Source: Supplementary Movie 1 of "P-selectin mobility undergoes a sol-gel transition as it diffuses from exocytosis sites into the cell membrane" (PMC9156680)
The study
The authors track single molecules of P-selectin, a leukocyte-capturing membrane protein, in live human umbilical vein endothelial cells (HUVEC). P-selectin is stored in granules called Weibel-Palade bodies (WPBs) and is secreted on stimulation.

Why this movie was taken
To illustrate the imaging and tracking method. Cells express full-length P-selectin-eGFP (shown in grey), are stimulated with histamine (100 µM in the paper), and are filmed by TIRF, which shows fluorescence close to the coverslip. Small regions centred on single WPBs were cut out and joined end to end, so several events may play in succession. The two panels appear to show the same region, the right one with tracking marks in red. A closing summary image shows a pseudo-colour map of lateral diffusion coefficient (left, with colour bar) and overlaid trajectories (right); it is not a time point. The paper gives 30 or 40 frames per second; a clock in seconds is printed, but its zero relative to fusion is not stated for the movie. Scale bar 2 µm (labelled in the summary image).

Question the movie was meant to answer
What happens to P-selectin-eGFP at and around individual WPBs after stimulation, and how do single molecules move?

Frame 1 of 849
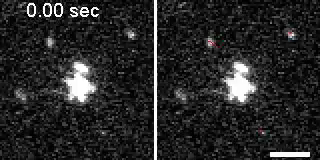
Human endothelial cells keep P-selectin in reserve in the membrane of Weibel-Palade bodies, elongated granules packed with coiled von Willebrand factor. Histamine acts through its receptor to raise cytosolic calcium, and these granules then fuse with the plasma membrane. Fusion makes the granule membrane continuous with the cell surface, so P-selectin, anchored by a single transmembrane segment, can in principle diffuse out and capture leukocytes. The experiment asks how readily individual P-selectin-eGFP molecules leave the fusion site, and whether they move freely or are held back, perhaps by the secreted von Willebrand factor or by other contacts.

At this moment, P-selectin-eGFP is still highly concentrated in one or two Weibel-Palade bodies near the basal membrane: an irregular main body about 1.5 µm across abuts a smaller one. The main body is broader than the typical slender rod, which could mean a granule already swollen by fusion or several packed together; display saturation prevents a choice. No cloud of P-selectin surrounds it, so a burst of release is not evident. The few faint spots nearby are probably single P-selectin molecules or small clusters already at the surface, although small vesicles near the membrane could look similar. Three carry tracks, one extending about half a micrometre, which suggests lateral movement.

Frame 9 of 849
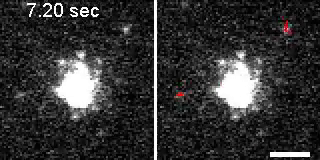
The granule is probably fusing with the plasma membrane and beginning to release P-selectin. Over 7.2 s the two bodies become one saturated patch about 2 µm wide. By the end, a ragged fringe and separate spots surround it, mostly within about half a micrometre. Spots detaching from the edge fit P-selectin molecules or small clusters entering the cell surface and starting to diffuse away. The broadening alone proves less: a granule settling deeper into the TIRF field would also brighten and appear larger, as would eGFP recovering from acid quenching if the tag faces the lumen.

Most P-selectin still stays at the site, so escape looks gradual at this stage. Farther out, mobility is mixed. One P-selectin molecule or cluster ranges over about 1 µm in the first few seconds before its track ends, probably through bleaching, dimming or leaving the TIRF field. Another has shifted only about 0.4 µm and a third has barely moved, which suggests slow or confined motion for some molecules but not all.

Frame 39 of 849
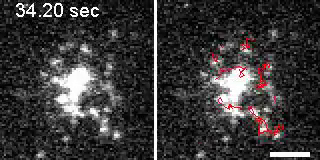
P-selectin is spilling out of the granule into the surrounding plasma membrane, which strengthens the earlier reading of fusion. The saturated patch first widens to about 2.4 µm by 11 s, then breaks into lobes and shrinks to a ragged core by 34 s. Meanwhile separate P-selectin spots multiply around it, most within about 2 µm and the farthest about 3 µm away. A granule merely settling into the TIRF field would not shed spots in this way. Bleaching may add to the core's loss, but it cannot create the new halo.

Escape is uneven. In fused Weibel-Palade bodies of the same cell type, P-selectin-EGFP diffuses at about 0.08 µm²/s (PMC4169479), which would carry a freely moving molecule roughly 3 µm in this time. The farthest spots match that, but a bright core lags behind. Some tracks are tight knots, while others wander 1–2 µm along the core's edge or outward, so mobility appears mixed. Probably some P-selectin remains in incompletely collapsed granule membrane or held by von Willebrand factor, but the movie cannot tell which. The brighter spots could be clusters rather than single molecules.

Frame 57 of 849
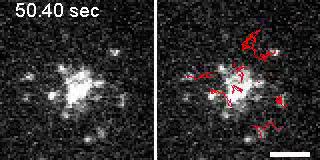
P-selectin continues to leave the fusion site, but much of what remains keeps rearranging within about 1 µm of it. Over 16 s the saturated core narrows, separates into clumps at about 45 s, briefly resembles a broken ring of spots, then becomes a compact patch about 1.2 by 1.7 µm again. This reshuffling argues against an intact, rigid granule; P-selectin is probably moving through partly collapsed granule membrane and adjoining plasma membrane, with something slowing its exit. Secreted von Willebrand factor is a candidate, but is unlabelled.

P-selectin molecules or small clusters differ in mobility. One has moved more than 1 µm outward within a few seconds, another wanders around a 1 µm area before shifting on, and a third stays in a knot under 0.5 µm wide. The outermost reach about 2.5 µm, no farther than before, while total signal falls, so escape, bleaching and exit from the TIRF field may all contribute. These rates rely on the printed clock.

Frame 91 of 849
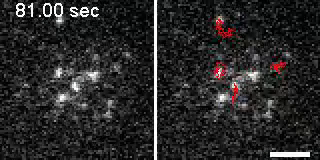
The P-selectin pool at the fusion site thins unevenly, and molecules keep gathering there between episodes of dispersal. Over 30.6 s the core splits into two clumps by 61 s, thins to a branching strand by 65 s, then gathers into a saturated patch by 72 s. By 81 s only four or five separate spots remain within about 1 µm of the old centre. Bleaching may explain part of the final loss but not the mid-interval recovery, which suggests that P-selectin returns to a retaining region or that its membrane re-enters the TIRF field. The last drop could also be temporary.

Around 56 s, tracks run from the core's edge to spots about 2 µm away, so P-selectin can escape. Now an outlier lies about 3.5 µm off, while tracks on other spots stay mostly within 0.5–1 µm. Such mixed mobility suits transient trapping, perhaps by von Willebrand factor or the cell cortex, though neither is visible.

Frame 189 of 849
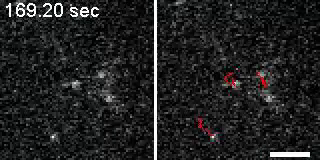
P-selectin reappears at the fusion site, disperses again and is then largely lost, so the low signal at 81 s was temporary, as suspected. About eight or more spots crowd the site by 95 s, and its signal recovers further until about 108 s. Bleaching cannot explain this, and neither can a splice to another granule: the recovery is gradual and fluctuating, the background stays steady, and one outlying P-selectin molecule is tracked straight through 95 s. Membrane returning to the TIRF field, redistribution or another delivery could. Fused Weibel-Palade bodies can receive further ones (PMC4169479).

Around 110–112 s P-selectin briefly forms a bright, incomplete ring about 1.7 µm across with a dark centre, which is gone by 113.4 s. It is brightest about 0.5 µm from its middle, close to the radius of a fused, rounded Weibel-Palade body (0.49 µm; PMC4169479), so it may line a fused granule cavity, although chance crowding is possible.

Some P-selectin escapes from the edge, along outward tracks of roughly 1.5–2.5 µm between 108 and 140 s, while some at the core stays in knots about 0.5 µm wide. By 155–169 s only a few dim spots remain, consistent with escape plus bleaching; one lies nearly 3 µm away with a track of about 1 µm.

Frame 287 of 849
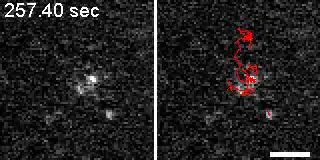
P-selectin around the first site is nearly exhausted, and a separate release event then follows. Scattered P-selectin spots persist until 198 s, some wandering only 0.5–1 µm, but by 212 s only one clear spot remains, consistent with outward diffusion plus bleaching. At 218 s a compact, rounded body about 0.9 µm across appears at once, as the background pattern shifts. So complete a loss followed by so sudden a gain is probably a splice to another Weibel-Palade body, unlike the gradual recovery near 95 s. Its size fits a granule that has just rounded up on fusion, when spheroids average about 1 µm across (PMC4169479).

This granule becomes lobed within 2 s, sheds P-selectin spots by 223 s and breaks into clumps by 227 s. It disperses over the next 30 s, leaving two spots at the core and one outside. One tracked P-selectin molecule or cluster winds through the core, then is nearly 2 µm out by 243 s. Its track later forms a second knot farther out, with no spot visible there by 257 s, so it may have bleached or moved on. Alternating confinement and travel suggests transient trapping, by contacts the movie does not show.

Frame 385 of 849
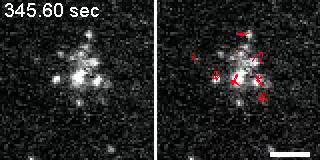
A fresh Weibel-Palade body probably releases its P-selectin here. The previous site first runs down to a single bright spot at 272 s and almost nothing by 288 s, so most P-selectin has diffused away, bleached or left the TIRF field. At 297 s a saturated body with a smaller one abutting it appears, and by 302 s the pair spans about 2 µm, much like the movie's opening. New fusion at the same place is possible, since the background does not visibly change. A splice to another event is likelier, because distant P-selectin spots appear at the same instant.

The bodies merge by 317 s, and P-selectin spots appear up to about 3 µm away. The saturated area then fragments, leaving about ten spots or clumps over roughly 3.5 by 2.7 µm by 346 s. This stepwise shedding repeats the first event, so uneven escape looks like a recurring feature.

One P-selectin molecule or cluster loops through about 1 µm at 331 s, but at the end most tracks are knots of 0.7 µm or less, even outside the core. Some restraint may therefore extend beyond the granule, although short tracks alone could also look confined.

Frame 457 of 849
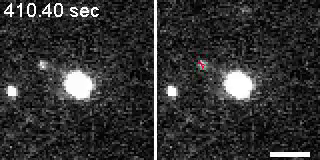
The third Weibel-Palade body has given up most of its P-selectin, and another, spliced in, now appears still loaded. By 356 s P-selectin spots form a partial arc about 2 µm from a saturated core, and one tracked spot wanders about 1 µm some 3 µm away. The core branches at 367 s, loses most of its brightness by 378 s and is a faint cluster by 389 s. Outward diffusion plus bleaching fits this loss. At 400 s two bright spots remain, one track spanning about 1 µm across the core, so residual P-selectin is not immobile.

At 410 s the new body appears as the background brightens abruptly, which marks the splice. It is rounded, about 1.3 µm across and without a shed halo, which suggests it has not yet dispersed its P-selectin. It could be a swollen fused granule, since fusion rounds these granules up (PMC4169479).

The speed of this spread matches ordinary membrane diffusion. Near 383 s one P-selectin molecule or cluster moves about 1 µm outward in 1.8 s, or about 0.14 µm²/s, not far above the 0.08 µm²/s found in fused granules (PMC4169479). Consecutive camera frames would instead imply nearly 4 µm²/s, so the printed clock is the better guide.

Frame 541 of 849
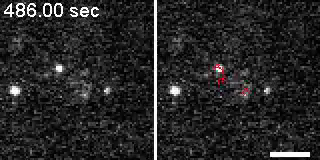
The fourth Weibel-Palade body releases its P-selectin, supporting last note's reading that it was still loaded. The rounded body first nearly doubles in area by 416 s and turns lobed, as P-selectin starts spreading from it. By 423 s it is angular, with a lobe beside it and a tracked P-selectin spot about 2 µm out. By 436 s several spots surround a shrunken core, the farthest about 3 µm away, and by 448 s only a dim patch remains at the site. Loss is thus steep at first, then tails off: a few spots linger at 461–473 s and a faint remnant at 486 s.

A bright neighbour about 3 µm away, probably an unfused granule or immobile cluster, stays put and visible throughout. It argues against a splice here. It dims by only about a third while the core nearly empties, so bleaching contributes but is not the main cause of the core's loss, although saturation could hide some dimming. Outward diffusion fits better. One track crosses the core's edge and others wander 1–2 µm, yet some near the core remain compact, so brief retention of a minority is still possible.

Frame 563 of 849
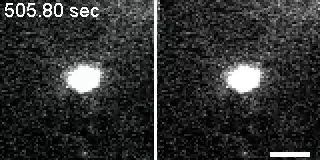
The fourth Weibel-Palade body reaches the end of its release, and a different granule, still loaded, then takes its place. Until 502 s only a dim, diffuse patch of P-selectin about 1 µm across remains at the fusion site, probably a small fraction held in residual granule membrane or slightly deeper in the TIRF field. Single molecules or small clusters still pass through: one tracked spot explores about 1.2 µm and by 493 s lies in the remnant, so P-selectin can apparently enter the site as well as leave it. Another stays within about 0.5 µm beside it at 500–502 s. The site therefore seems permeable, with local slowing at most.

By 506 s a saturated body about 1.7 by 1.4 µm occupies the site. The stable neighbour vanishes at the same moment and the background changes, so this is almost certainly a splice, which also favours splices for the earlier abrupt reloads. The new granule has no shed spots or tracks, so most of its P-selectin probably remains in place.

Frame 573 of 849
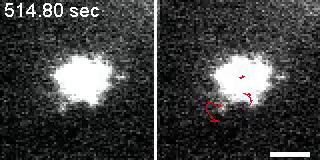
The new Weibel-Palade body is probably fusing with the plasma membrane and starting to release the P-selectin it still held. Within two movie frames P-selectin spots appear up to about 1.7 µm from its centre. The saturated patch then widens steadily from about 1.7 by 1.4 µm to 2.9 by 2.5 µm, roughly tripling in area, and its outline turns lobed. A granule settling into the TIRF field would brighten and look wider, but would not readily shed separate spots. More likely, P-selectin is spreading into the cell surface while granule membrane flattens toward the coverslip. No core loss is visible yet, though saturation would hide it.

One P-selectin molecule or small cluster curves through about 1 µm outside the site and ends closer to the patch, so motion is not purely outward. Another starts as a knot just inside the edge, then moves about 0.5 µm into a lobe. The central track barely moves, but may follow the centre of the whole mass, so it is weak evidence for trapping.

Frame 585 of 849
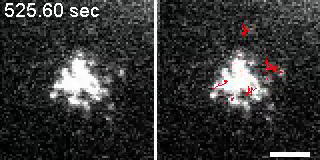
The granule's P-selectin is now dispersing into the plasma membrane, which confirms fusion: the core loss that saturation could have hidden has become visible. The patch stays solid until 516.6 s, then shrinks and turns angular by 518.4 s as P-selectin spots appear on several sides, most within about 2 µm. Its margin then breaks up, and by 525.6 s gaps have split the lower core into lobes. Bleaching could dim the core but would not surround it with spots. Shedding in several directions suggests spread through continuous membrane rather than along one route.

One tracked P-selectin molecule or cluster drifts from about 1.7 to 2.5 µm out, while another lingers beside the core within about 1 µm. Over the few seconds these tracks last, free diffusion at the rate known for P-selectin would cover 1–2 µm, so the compact track hints at restraint, although one molecule can stay close by chance. The central track makes a longer jump by 523.8 s and is gone at the end, reinforcing the earlier caution that it followed the mass rather than one retained molecule.

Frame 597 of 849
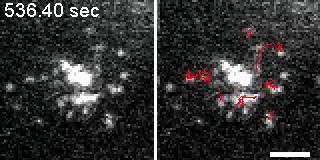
Dispersal accelerates as P-selectin leaves the fused granule in nearly all directions. Its core stays a solid patch, about 2 µm across, until 529.2 s. By 531.0 s it has shrunk sharply, with an arc of clumps about 1 µm away on one side. By 536.4 s two bright remnants persist, about 1.2 µm apart, and separate P-selectin spots reach about 3.4 µm out. Spots multiplying while the core shrinks fit spread through continuous membrane, not bleaching.

The remnants may be residual granule membrane or P-selectin held by unlabelled von Willebrand factor, but crowding alone could look the same. One track spans about 1 µm inside the smaller remnant, so its P-selectin is probably not fixed.

One tracked molecule or cluster moves about 1.5 µm net in about 5 s, then jitters. Ordinary membrane diffusion near 0.1 µm²/s is enough for that, although its long straight steps could also be neighbouring spots linked by mistake. Another shifts about 1 µm outward through two successive knots, as it would if it paused twice, but a random walk can also cluster in this way.

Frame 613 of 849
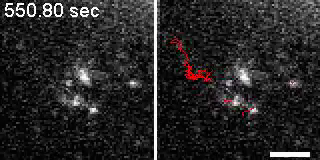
The granule has now released most of its P-selectin, and the two remnants go differently. The smaller one breaks into separate spots by 540 s, which scatter by 543.6 s, so crowding explains it better than a fixed patch of membrane. The larger stays saturated until 543.6 s, then becomes a dim streak under 1 µm long, perhaps the last granule membrane to empty. Bleaching may contribute, but spots moving outward as the site empties show that diffusion drains it.

One P-selectin molecule or cluster lingers in a zone about 1.2 µm wide until 543.6 s, then its track runs nearly 2 µm outward, ending about 4 µm from the core; its spot is faint by the end. Another, about 2.5 µm away on the opposite side, stays within about 0.1 µm from 540 s to the end. Free diffusion at the rate known for P-selectin would carry it nearly 2 µm in those 11 s, so it is probably held. This favours locally varying mobility, possibly transient contacts with cortex or von Willebrand factor, although the cause is not visible.

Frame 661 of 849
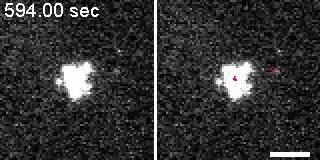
The granule nearly exhausts its P-selectin before another one, still loaded, replaces it. By 558 s the dim core streak has become three bright spots within about 1 µm, so I was wrong to picture steady final emptying: a few P-selectin molecules or clusters probably return by diffusion, or lie in membrane moving within the TIRF field. The immobile outlier stays in place until 571 s, so no splice explains this recovery. The spots thin out by 572–580 s, leaving a faint haze at 587 s, as expected from dispersal plus bleaching.

Mobility stays mixed. The outlier has kept within about 0.1 µm for some 30 s before it vanishes. Another spot moves in and then stops about 3.5 µm from the site, holding nearly the same position from about 560 to 581 s, with a spot there again at 587 s, while neighbours come and go. Chance could hardly keep free molecules there, so these are probably transiently held, perhaps at endocytic pits, unless different molecules visit.

At 590 s a round, saturated body about 0.9 µm across appears against a changed background, almost certainly a splice. Within 4 s it widens to a lobed mass about 1.6 by 2 µm with a small spot attached, so it has probably just fused and begun early release.

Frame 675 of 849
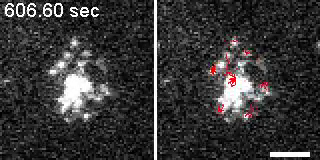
The granule is fused and releasing P-selectin into the plasma membrane, so the small attached spot at 594 s was probably early release. The saturated core first buds spots at its edge, then narrows to about 1.2 by 2 µm by 597.6 s. Shedding accelerates after 601.2 s: the core becomes star-shaped by 604.8 s, and two seconds later spots lie on most sides, some in an arc and the farthest about 2.3 µm from its centre. The arms could be granule membrane deforming or simply crowded P-selectin molecules leaving.

One tracked molecule or cluster, already outside at 594 s, explores about 1.2 µm and heads outward by 604.8 s; its track then disappears. Another, beside the core, stays within about 0.3 µm from 597.6 to 606.6 s. This repeats the earlier contrast in mobility. Free diffusion would carry P-selectin well over 1 µm in those 9 s, so the second is probably held for a time, by contacts the movie does not show. The central track fans out inside saturated signal, so it probably follows the changing mass.

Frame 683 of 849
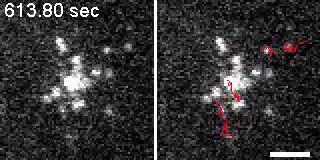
The fused granule is draining quickly: its saturated core falls from about 2 µm long to roughly 1 µm by 613.8 s, while separate P-selectin spots persist around it. Loss is uneven. The core becomes branched at 608.4 s, compacts, and briefly looks ring-like at 612 s, with a dim centre. That ring could be P-selectin lining a residual granule cavity, but it is gone by the next view, so chance crowding is equally plausible.

One P-selectin molecule or cluster leaves the core's edge and travels nearly 2 µm outward after 610.2 s. Others move toward the site: one comes in from about 4.6 to 3.3 µm, then lingers there, and another track extends about 1 µm from the edge into the core, although linking inside crowded signal is unreliable. Movement in both directions suits diffusion through continuous membrane rather than directed expulsion. The compact spot beside the core stays put until 610.2 s, then is gone at 612 s along with its track, so any holding was temporary unless it bleached.

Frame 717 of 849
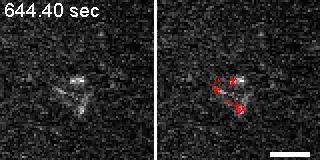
The granule gives up nearly all its remaining P-selectin, as expected when a fused membrane drains by diffusion. By 619.2 s the compact core stretches into a strand about 1.8 µm long, surrounded by separate spots. By 622.8 s it is much dimmer, with the farthest spot about 3.7 µm away. It then breaks into small clumps, and by 639 s only faint spots remain near the site. Bleaching probably adds to the late loss.

One track crosses the core and emerges about 1 µm beyond it by 619.2 s, suggesting that P-selectin can pass through the fusion site, though linking errors are likely in such crowding. Another extends about 2 µm, probably outward. A third stays within about 0.8 µm, almost 2 µm from the core, so mobility still varies beyond the granule.

These tracks contain more steps than the movie shows frames, so most camera frames are probably not displayed. Compact tracks then span seconds rather than fractions of a second and can reflect real restraint, although a short random walk can also stay compact.

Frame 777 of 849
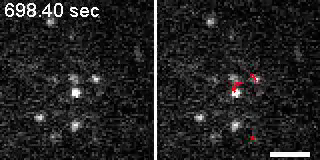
The last granule's P-selectin runs down to five separate spots by 653 s, and another Weibel-Palade body then releases its contents. At 662 s a compact, saturated body about 0.8 µm across appears with no tracks, probably after a splice. Its round shape could mean a small granule or one already rounding up on fusion, as seen in other Weibel-Palade body work. By 671 s its P-selectin forms a lobed core about 1.6 µm wide inside a halo more than 3 µm across, and by 680 s over a dozen spots surround a shrunken core. This is rapid lateral spread, and the halo thins by 689 s.

A bright focus about 0.5 µm wide remains at the site at 698 s. One track stays there from 671 s, arguing against a splice and suggesting that some P-selectin is held, probably in residual granule membrane, although the track may follow a shrinking mass. Meanwhile another track spans about 2.7 µm outside the core, so mobility differs sharply within this one event.

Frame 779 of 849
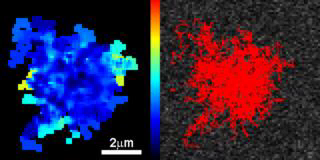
P-selectin, summed over the tracked releases, explores a patch of plasma membrane around the fusion site far larger than a granule: trajectories fill about 4 µm densely and reach about 3–4 µm from the centre in places. This is a summary image, not a later moment, so the cell has not changed since 698 s.

Most of the map lies near the low end of the diffusion scale. Values are lowest within about half a micrometre of the centre, near a fifth of the scale, and rise to almost a third beyond 2 µm. P-selectin may therefore move most slowly in or beside the fused granule, perhaps because of curved, crowded membrane or von Willebrand factor. The bar has no numbers, however, so low values alone do not show that the surrounding membrane restrains it. The coefficients also come from the initial slope of each displacement curve, so they report short-term mobility and may miss pauses later in a track. Small slower and faster patches intermingle, as the mixed tracks suggested.

The fastest patches sit toward the rim. P-selectin may move more freely there, but a few fast molecules would reach farthest, and sparse tracks make these estimates unreliable. Crowding and linking errors weaken the central values too.

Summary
Weibel-Palade bodies hold P-selectin in their membrane. Histamine raises calcium, they fuse with the plasma membrane, and P-selectin can then diffuse over the cell surface. The movie shows about seven successive releases. The first granule, bright at 0 s, sheds P-selectin spots by 34 s and is low at 81 s. Its signal then recovers gradually to about 108 s, in the same recording, briefly forms a ring at 110–112 s and fades by 169 s. Other loaded granules appear abruptly at about 218, 297, 410, 506, 590 and 662 s. The background jumps at 410, 506 and 590 s, which marks splices; the others are probably splices too, least surely at 297 s. Several first appear as rounded bodies roughly 1 µm across, as expected just after fusion (PMC4169479). Most releases run alike: the core breaks up, spots spread 2–4 µm, and few remain. The printed clock is credible, because spots move up to about 1 µm in 1.8 s, near the diffusion known for P-selectin (PMC4169479), and tracks have more steps than the movie shows frames. The closing map shows mostly low relative diffusion coefficients, lowest at the centre, with faster patches mainly toward the rim.

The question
The movie answers partly. It clearly shows that P-selectin leaves individual granules and spreads laterally in many directions, best in frames 563–613 and 661–717, where spots multiply as the core shrinks. Single molecules or small clusters move unevenly: in frames 597–613 one travels nearly 2 µm while another stays within about 0.1 µm. Some also move toward the site (frames 563, 683). Spread of 2–3 µm in some 30 s fits ordinary membrane diffusion, so no general block to escape is needed. The map (frame 779) has no numbers on its colour bar. Saturation, crowding and possible linking errors prevent exact diffusion measurements, and nothing here identifies what holds the slow molecules.

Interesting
First, P-selectin forms an incomplete ring around a dark centre at 110–112 s, gone by 113.4 s. Its radius of about 0.5 µm fits a fused, rounded granule (PMC4169479), so it could surround a fused cavity or secreted von Willebrand factor. Confidence is low, since it is brief and a ring at 612 s is briefer still; both may be chance crowding. Imaging von Willebrand factor and an extracellular fluid dye with P-selectin would distinguish these.

Second, a spot about 2.5 µm from the site stays within about 0.1 µm from 540 to 571 s, and another, about 3.5 µm away, moves in, then holds from about 560 to 581 s while others travel. P-selectin may be held at an endocytic pit or cortical contact. Confidence is fairly high that they are held, since free diffusion would carry P-selectin 2–3 µm in that time, but low for the cause. Co-imaging clathrin or actin, and tracking P-selectin with a mutated cytoplasmic tail, would test this.

Third, a focus about 0.5 µm wide persists at one place from about 675 to 698 s as its halo thins. Some P-selectin may stay in residual granule membrane or bind secreted cargo. Confidence is moderate, because saturation hides whether molecules exchange. Unsaturated imaging with a granule-membrane marker, with and without von Willebrand factor depletion, would help.

